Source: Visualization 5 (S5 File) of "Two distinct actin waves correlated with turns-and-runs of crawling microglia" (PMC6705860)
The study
The authors film primary microglia, taken from the cerebral cortex of 1-2 day old Sprague Dawley rats and plated sparsely on poly-D-lysine-coated coverslips, to study how actin dynamics relate to the way the cells crawl.

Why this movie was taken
It gives a label-free 3-D view of living, untreated microglia, to go with phase contrast, height maps and images of fixed cells. There is no fluorescent marker. Optical diffraction tomography combines 200 images taken at different illumination angles (1.33 s, 632 nm laser) into a 3-D refractive-index map, shown as an isosurface rendering in a single panel. Colour is refractive index, from 1.33 (blue) to 1.345 (dark red); it does not identify a particular molecule. The matching figure is viewed almost from above (azimuth -137°, elevation 84°); the movie probably uses the same view. The printed clock is in minutes, 0 to 39, over 40 frames, so about 1 min per frame. The scale bar is probably 10 µm, as in the matching figure; the movie does not state it.

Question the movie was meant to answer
What changes in shape, position and refractive-index structure can be seen in living microglia over tens of minutes, and where?

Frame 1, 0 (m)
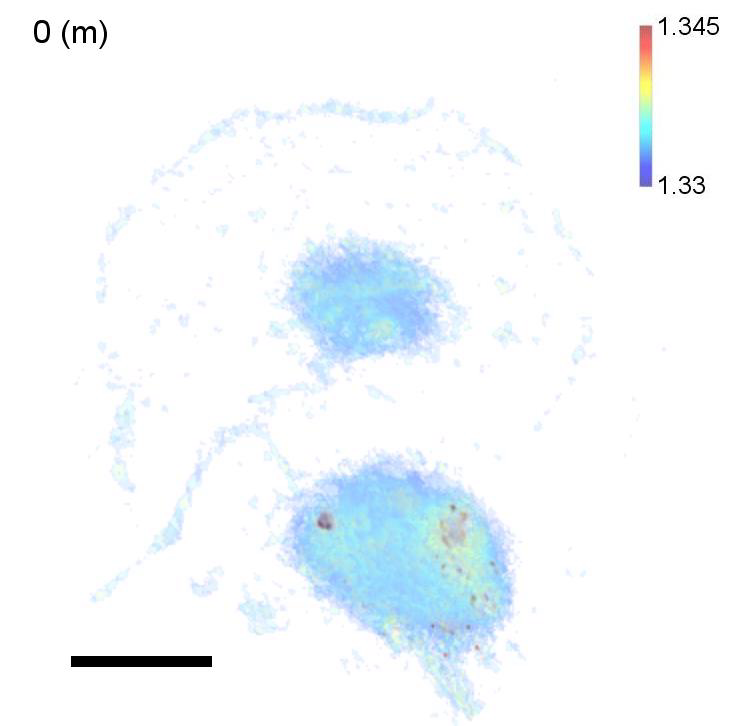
Two living microglia, the brain's resident macrophages, lie close together here. In culture, such cells typically crawl by polymerising actin beneath a broad, thin lamellipodium, while the cell body and a narrower tail follow. Refractive index mainly reports dry-mass concentration, so the organelle-packed body stands out, while the flat lamella falls mostly below the rendering threshold. Blank areas may therefore still be cell.

The upper microglion appears spread and polarised: its compact body, about 11 µm across if the bar is 10 µm, sits behind a broken arc roughly 35 µm wide. That arc is probably the thickened or ruffling rim of its lamellipodium. The lower microglion has a larger, denser body with a short process at the end away from its neighbour, possibly a tail. A thin strand beside it could be a membrane edge or process, and its owner is unclear.

The lower cell concentrates high-index granules on one flank, with a separate dense body on the opposite side. Lipid droplets, or lysosomes and phagosomes full of cargo, are plausible candidates, but index alone cannot identify them. The filming will test whether edges, bodies and granules move together or independently over 39 minutes; one frame cannot yet show direction of travel.

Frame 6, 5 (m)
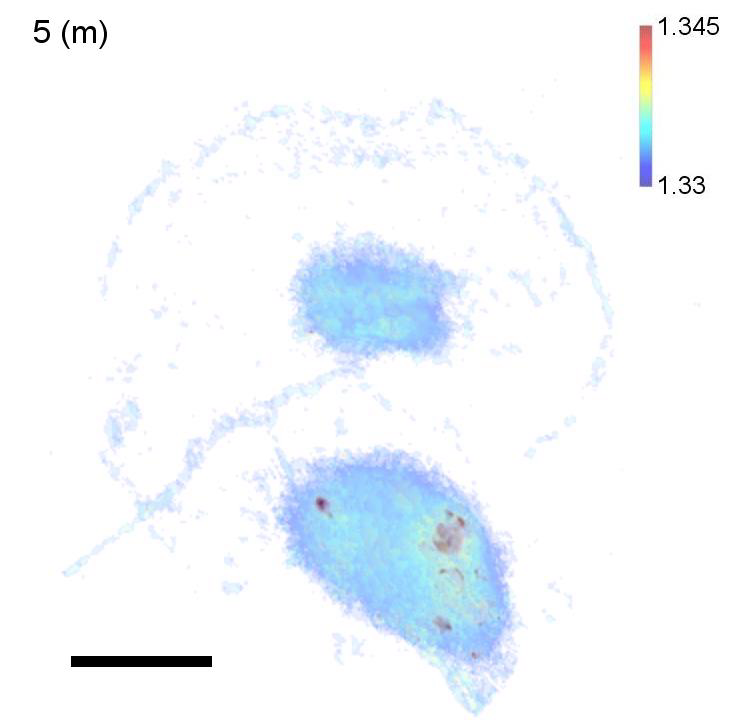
Both microglia are remodelling their edges faster than their bodies travel. The upper cell's body edges just under 1 µm away from the strand and becomes squarer. Its lamellipodial rim advances about 1-2 µm on the flank facing away from the strand, while the front barely moves and breaks into a diffuse band. Local actin assembly and ruffling could do this, though rim gaps may only be index falling below threshold.

The strand straightens and its outer part is drawn sideways by 2 µm or more, away from the lower body, as a tensed cell edge or fibre might be. At 3 minutes a curved margin briefly crosses it and arcs round the lower cell's flank, so a thin lamella, probably the lower cell's, may already be spread there. A thin link from strand to lower body persists, so ownership stays open.

The lower body tapers toward its tail, whose base broadens into a triangle, probably as cytoplasm and cortical tension redistribute. The large granule cluster holds position while the opposite dense body moves over 1 µm toward the upper cell, mostly after 2 minutes, so the contents do not move as one block. From 1 minute a ring persists beside the cluster, perhaps a vacuole or phagosome with a dense rim.

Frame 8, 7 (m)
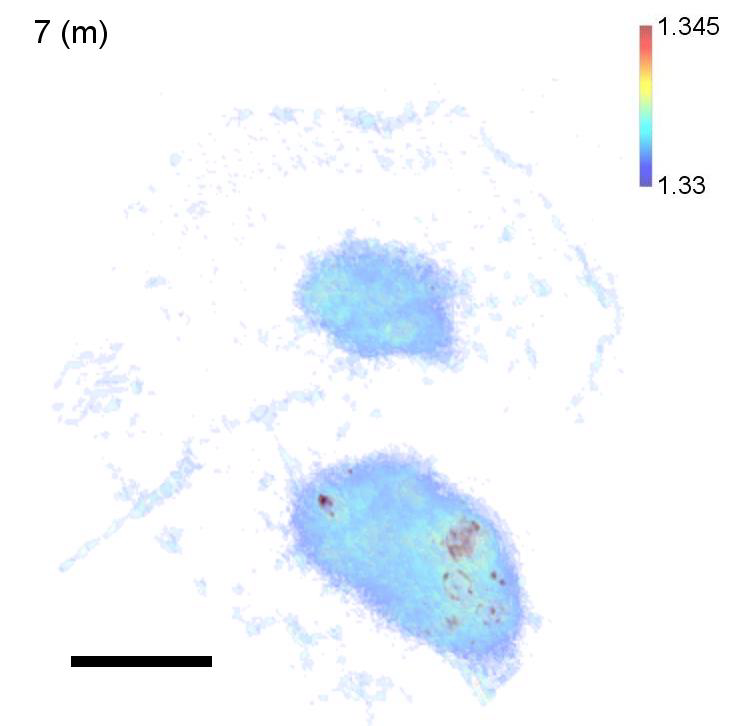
Both microglia keep ruffling while their bodies shift by only about 1 µm or less. Beside the strand, a small marginal loop becomes an upright band at 6 minutes, where a similar band stood at the start, and then a ridged patch about 6 µm wide, farther out. Actin-driven membrane folding probably lifts a thin lamella above threshold. At 6 minutes the band reaches the strand and patches continue beyond it along the lower cell's flank, so the lamella may be the lower cell's as easily as its neighbour's. The upper cell's front rim nearby fades into scattered pieces, while the opposite rim creeps outward by just under 1 µm.

Low-index patches beside the lower body spread into a scattered arc toward the tail at 7 minutes. This supports a broad lamella on that flank, although its attachment to the body cannot be seen.

The lower cell's tail shortens by about 1 µm, consistent with slight retraction. Its granule cluster now shifts about 1 µm with the adjacent flank, while the opposite dense body barely moves. The ring becomes more complete and granules regroup near the tail; vesicle movement or changing depth could explain this.

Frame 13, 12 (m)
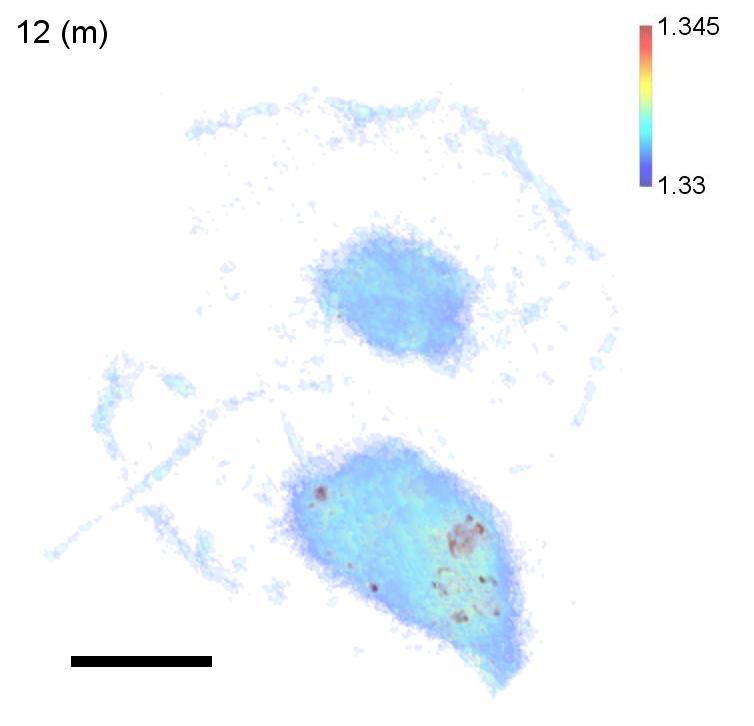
The two microglia keep rebuilding their thin margins while their bodies creep by only about 1 µm. The upper cell's front thickens into a nearly continuous rim at 8 minutes, gains a second inner line at 9, fades at 10 and partly returns without clear net advance. This suggests repeated ruffling, possibly with folds moving inward, rather than sustained protrusion. Its body shifts just over 1 µm away from the strand-side flank.

The strand-side patch becomes a curled edge, and at 8 and again at 10 minutes a curved margin runs from it across the strand and around the lower cell's flank. This favours the lower cell's ruffling lamella, opposite its tail. The strand is drawn about another 1 µm sideways, away from the lower body; it could be its neighbour's tensed rear edge, though its thin link to the lower body persists.

The lower body moves slightly away from its tail, whose base tapers and looks denser. The ring shifts inward by about 1 µm while the main cluster barely moves, and small granules appear along the opposite margin from 11 minutes, by transport or by rising above threshold.

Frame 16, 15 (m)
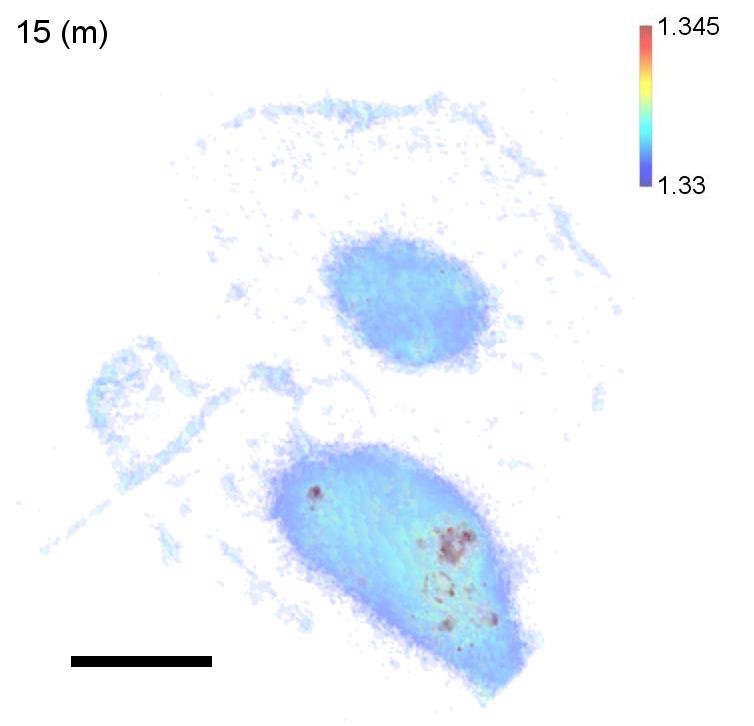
The lower microglion lengthens along its body-to-tail axis without clear net travel. Its front flank pushes about 1 µm toward the strand-side lamella, while the tail end also extends by just under 1 µm and widens. The angular shoulder facing its neighbour smooths away, suggesting redistributed cortical tension and cytoplasm. The main granule cluster moves nearly 1 µm inward, whereas the opposite dense body and the ring shift less. The small granules I noted along the opposite margin mostly fade, so they were probably crossing threshold or depth.

The strand's inner end curves into the lower body at 14 minutes and remains nearly joined at 15 by a thicker link, which favours a fold or edge of that cell. A margin again sweeps across the strand and around its flank at 14 minutes, then the strand-side patch closes into a loop about 7 µm wide, probably a ruffling lamella.

The upper cell's body rounds and edges up to 1 µm away from the strand; its front fades and reforms without clear advance.

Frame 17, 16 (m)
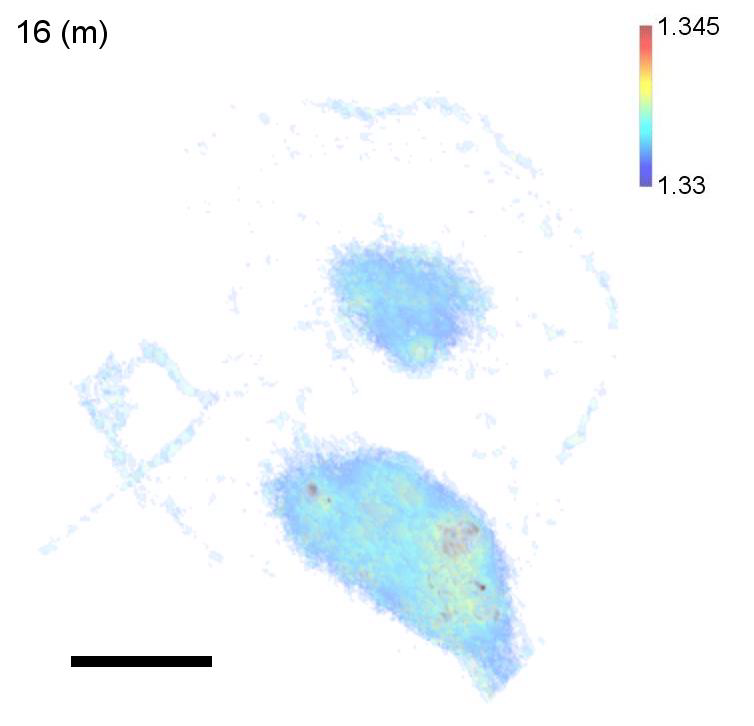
Both microglia keep remodelling their thin margins with little body travel. The strand-side lamella pushes its outer edge out by roughly 1 µm, and its loop becomes four-sided. One side of it crosses the strand and continues toward the lower cell's flank. That crossing suggests two overlapping edges, probably the lower cell's lamella and its neighbour's rear edge or fibre.

The strand's link to the lower body is no longer seen, but both bodies abruptly render 15-20% smaller and grainier in this one minute. A focus, background or reconstruction change is therefore likelier than two cells thinning together, and the loss of so thin a link says little about who owns the strand. The same caution covers the upper body's taper toward its neighbour, the narrower tail neck of the lower cell, and the fading of its granules and ring.

The upper cell's rim still shows in pieces along its far flank and toward the rear, outlining a broad fan, and a denser spot stands out in the tapered end of its body. The lower cell's main cluster lies about 0.5 µm nearer its flank, and its front dense body barely moves.

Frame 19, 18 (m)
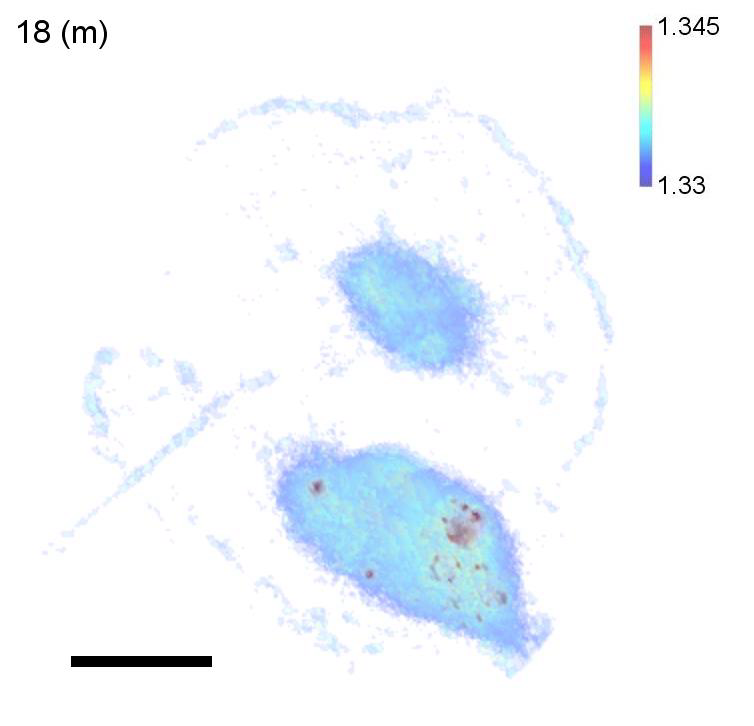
The lower microglion pulls in its tail while its thin margin stays spread. The tail end shortens and swings about 2 µm toward the granule-rich flank, probably through actomyosin contraction or a shift in adhesion. The opposite end of the body stays within about 0.5 µm on average, with one corner drawing back and the other, nearer its neighbour, filling slightly, so this is rear compaction rather than forward crawling.

A patchy margin now runs several micrometres outside the lower body, from the strand toward the tail, supporting a broad lamella there. The strand-side loop breaks up at 17 minutes and returns as an open arc, consistent with a ruffle collapsing and reforming. The strand stays in place and its inner part becomes visible again toward the upper cell as the rendering sharpens, so this is probably not growth; it still fits that cell's rear edge, without proving it.

The upper cell's rim becomes almost continuous from front to far flank without clear advance; its body narrows to an oval in place.

The ring and granules sharpen again, supporting a focus or reconstruction cause for their fading. A separate dense spot strengthens near the lower cell's opposite margin, perhaps a vesicle changing depth.

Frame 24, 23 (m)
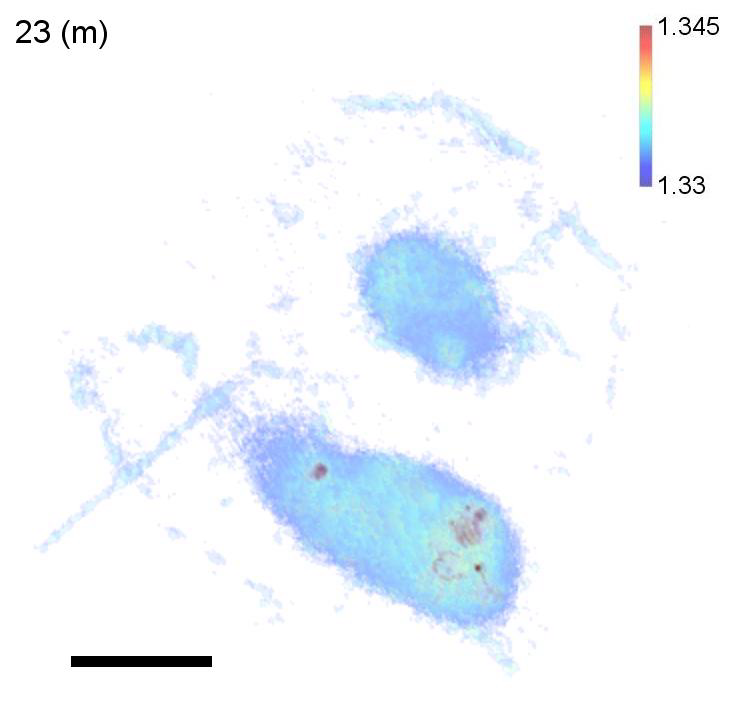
The lower microglion now shows its first coordinated front-and-rear change. Its tail base thins from 21 minutes and rounds off by 23, leaving only a faint remnant at the old tip. The opposite end creeps toward the strand from 19 minutes and then bulges, gaining over 3 µm in all, about 2 of it in the last minute. Rear contraction probably drives cytoplasm forward into a lamella already there, so this may be thickening rather than new protrusion.

The granule cluster and ring stay within about 0.5 µm, and the front dense body moves about 1 µm toward the upper cell, so the contents have not followed the bulge. The dense spot near the opposite margin fades by 21 minutes.

Brief patches outside that margin at 20 and 22 minutes suggest ruffling. The strand's inner end bends toward the lower body at 21 and nearly meets the bulge at 23; its ownership stays open.

The upper cell's body moves just over 1 µm away from the strand. Its rim fragments, then its front re-forms without advance, while folds appear between body and far flank.

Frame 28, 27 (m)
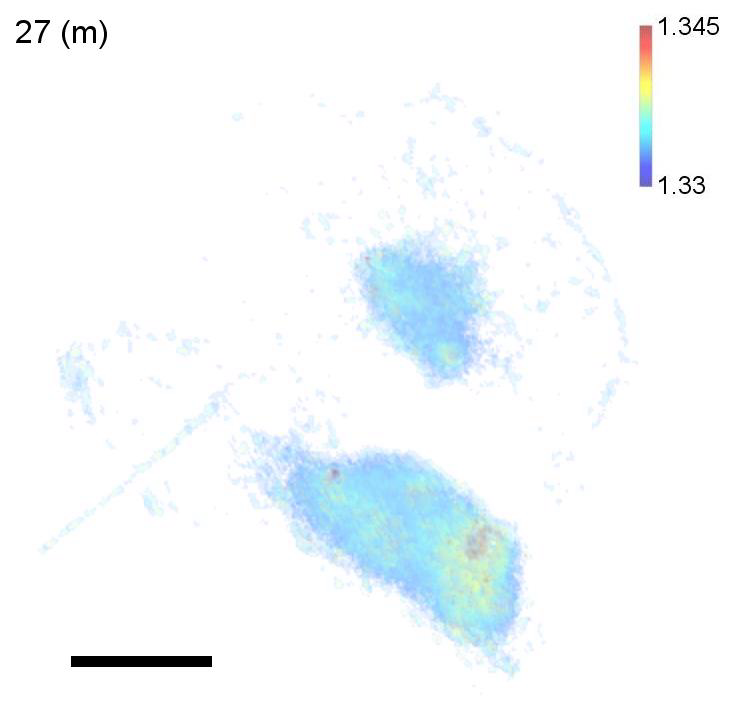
The lower microglion reverses its forward bulge, so the coordinated front-and-rear movement now looks more like a transient shift of cytoplasm than the start of a crawl. From 25 minutes its tail side pushes back out by almost 1 µm and becomes angular. The dense front has withdrawn by about 1.5 µm at 26 minutes, leaving a grainy fringe that suggests thinned, still spread lamella. Actomyosin tension has probably eased at the rear and squeezed the middle.

At 27 both cells abruptly render grainier and smaller, the upper body by about a fifth. The further 1 µm of front withdrawal, much of the hollowing of the lower cell's flank and the final loss of its ring, which was already breaking up from 25, may therefore be a focus or reconstruction change. The granule cluster and front dense body are better guides: each shifts about 1 µm tailward, mostly in the last minute, while the strand stays put, so this is not stage drift.

The strand-side margin crosses the strand at 24, then collapses into a patch at its outer edge, consistent with continued ruffling. The upper cell's body now looks like a wedge around its stationary denser spot, partly because its faint borders have dropped out; its rim re-forms along the far flank while its front fades without sustained advance.

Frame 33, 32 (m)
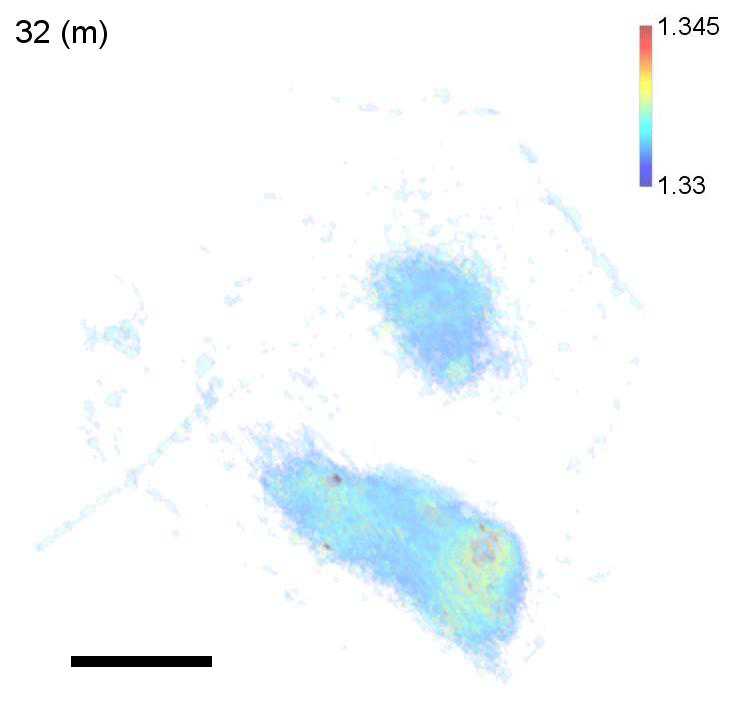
The lower microglion narrows into a waist and holds its length, with no clear crawl. Its middle and front portion thin by about 1 µm and its granule-rich end bulges outward by about 0.5 µm, probably as cortical tension pushes cytoplasm toward the ends. Its front wavers by 1-2 µm from minute to minute, and the dense part ends no more than about 1 µm nearer the strand. Cytoplasm may be shuttling within a lamella that stays spread, but the fringe is too grainy to prove it. The front dense body does not follow; it stays within about 0.5 µm. A small dense granule appears near the hollowed flank at 32.

Both cells stay grainy throughout, so the loosened outline of the granule cluster and the missing ring say little about vesicles.

The strand-side margin repeatedly arches, crumples and re-forms; at 29 and 31 minutes it crosses the stationary strand, with fragments continuing outside the lower cell's flank at 31, again favouring that cell's ruffling lamella.

The upper cell's rim becomes almost continuous at 29-30 minutes, then breaks up; one far-flank segment lies 1-2 µm farther out at 32, too recent to call sustained protrusion. Its body and previously stationary dense spot shift about 1 µm away from the strand, probably drawn along together.

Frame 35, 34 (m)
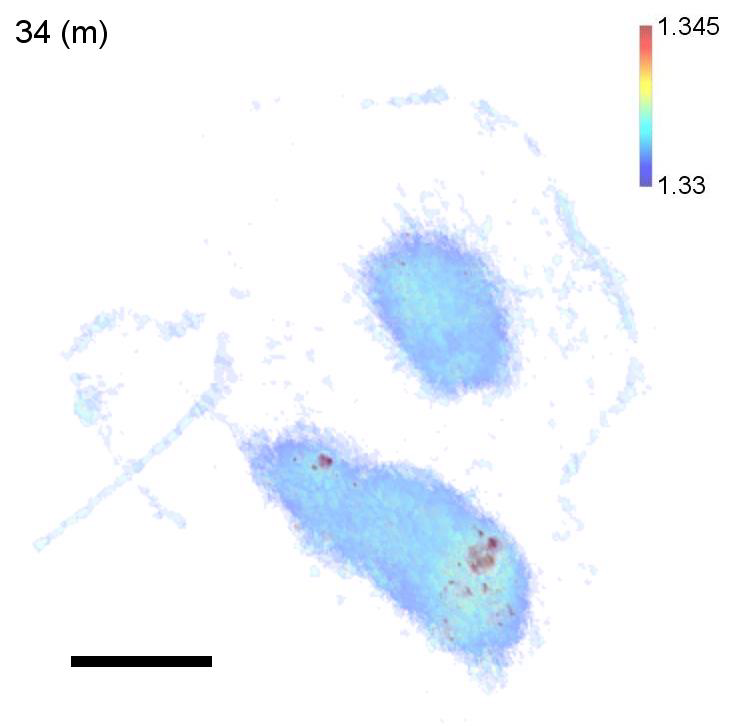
The lower microglion's contents now move apart along its length. The front dense body, which had held still, moves about 1.5 µm toward the strand-side lamella, mostly in the first minute, and the adjoining tip lies 1-2 µm farther out. The rear granule cluster stays within about 0.5-0.7 µm and the rear corner rounds without following, so the cell is probably being stretched by cytoplasm flowing forward, not yet crawling. A thin link, probably a membrane fold or retraction fibre, again joins its tip to the strand, leaving ownership open.

Both cells lose their graininess together at 33 and at once render larger, the upper body by nearly half. Neither cell could plausibly gain that much mass in a minute, so this is probably a reconstruction change, and some of the lower tip's advance belongs to it; the dense body's shift is the firmer evidence. Scattered granules and parts of the ring sharpen again beside the cluster.

The strand-side lamella fills into a patch at 33, then opens into an arch, while a margin briefly outlines the lower cell's far flank: more ruffling of a spread sheet.

The upper cell's rim reconnects from front to rear, but the outlying segment gains no ground, so I now read it as a fluctuation. The dense spot at its tapered end fades, perhaps for the same imaging reason.

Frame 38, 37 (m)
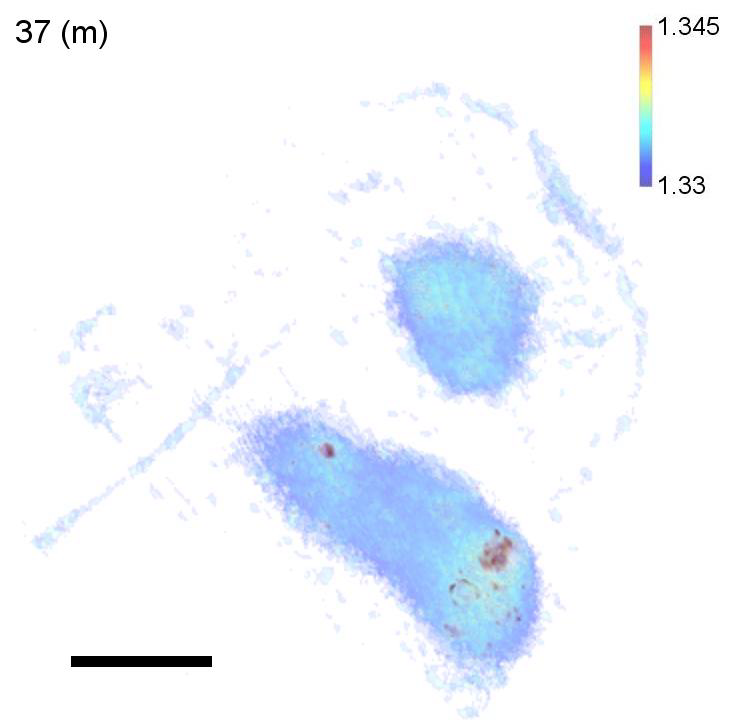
The upper microglion's body now travels through its spread lamella. It moves about 1.5 µm away from the stationary strand, continuing its earlier small steps, while its front broadens. The far-flank rim thickens and folds span the gap behind it, but the rim gains little ground, so the cell is probably pulling its body toward an existing margin.

The lower cell's front withdraws by 1-2 µm at 36 minutes and refills by 37, consistent with more cytoplasmic shuttling. At 36 its hollowed flank deepens, and a long margin appears several micrometres outside it, from near the strand toward the rear, then mostly vanishes. This transient ruffle is the clearest evidence yet for a broad lamella there. Curled folds appear beyond the rear at 37, perhaps another ruffle or blebs.

The granule cluster moves almost 1 µm toward its adjacent flank and the front dense body about as far toward the upper cell. A ring reappears beside the cluster; if it is the earlier one, its loss was a reconstruction effect or depth change.

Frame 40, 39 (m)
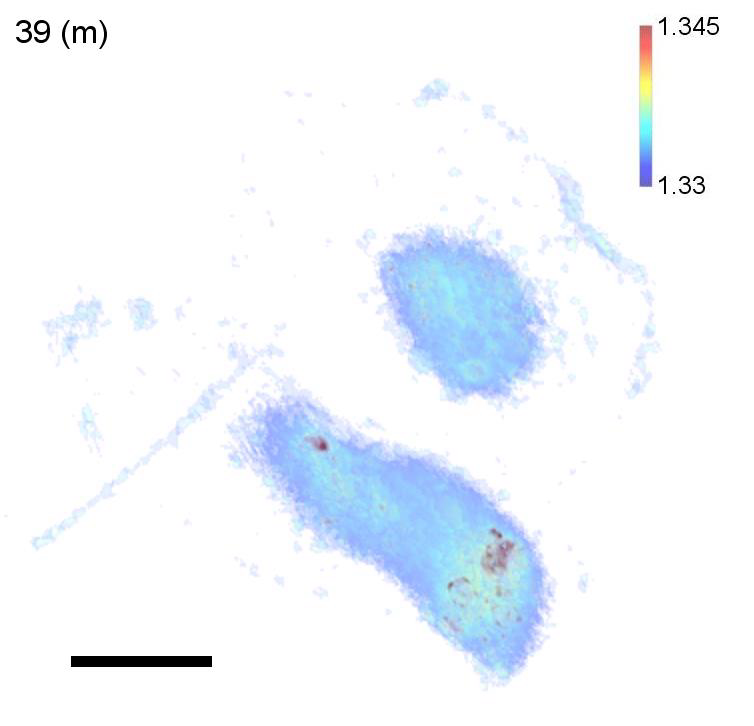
The lower microglion bends its front and tapers its rear, so the movie closes with reshaping rather than crawling. The corner of the front facing its neighbour advances by roughly 1 µm by 38 minutes and the front dense body moves almost as far, but the other corner draws back by about 1 µm by 39, so the tip turns toward the upper cell without clear net gain. The opposite end tapers into a short point. The side facing its neighbour hollows behind the front. Probably cortical tension narrows the waist while adhesions hold both ends. The curled folds beyond the rear vanish by 38 minutes, favouring a transient ruffle or blebs. The granule cluster and ring stay within about 0.5 µm.

The upper cell's body becomes oval but stops travelling. Its far-flank rim swings outward, then partly withdraws, keeping about 1 µm; the front rim fragments. The spot at its tapered end returns as a faint ring, perhaps a vesicle.

The strand-side lamella fills at 38, then breaks apart, and a link again bends from the strand toward the lower tip, leaving ownership unresolved. Over the whole movie, margins remodel faster than either body moves; index alone cannot confirm the actin driving it.

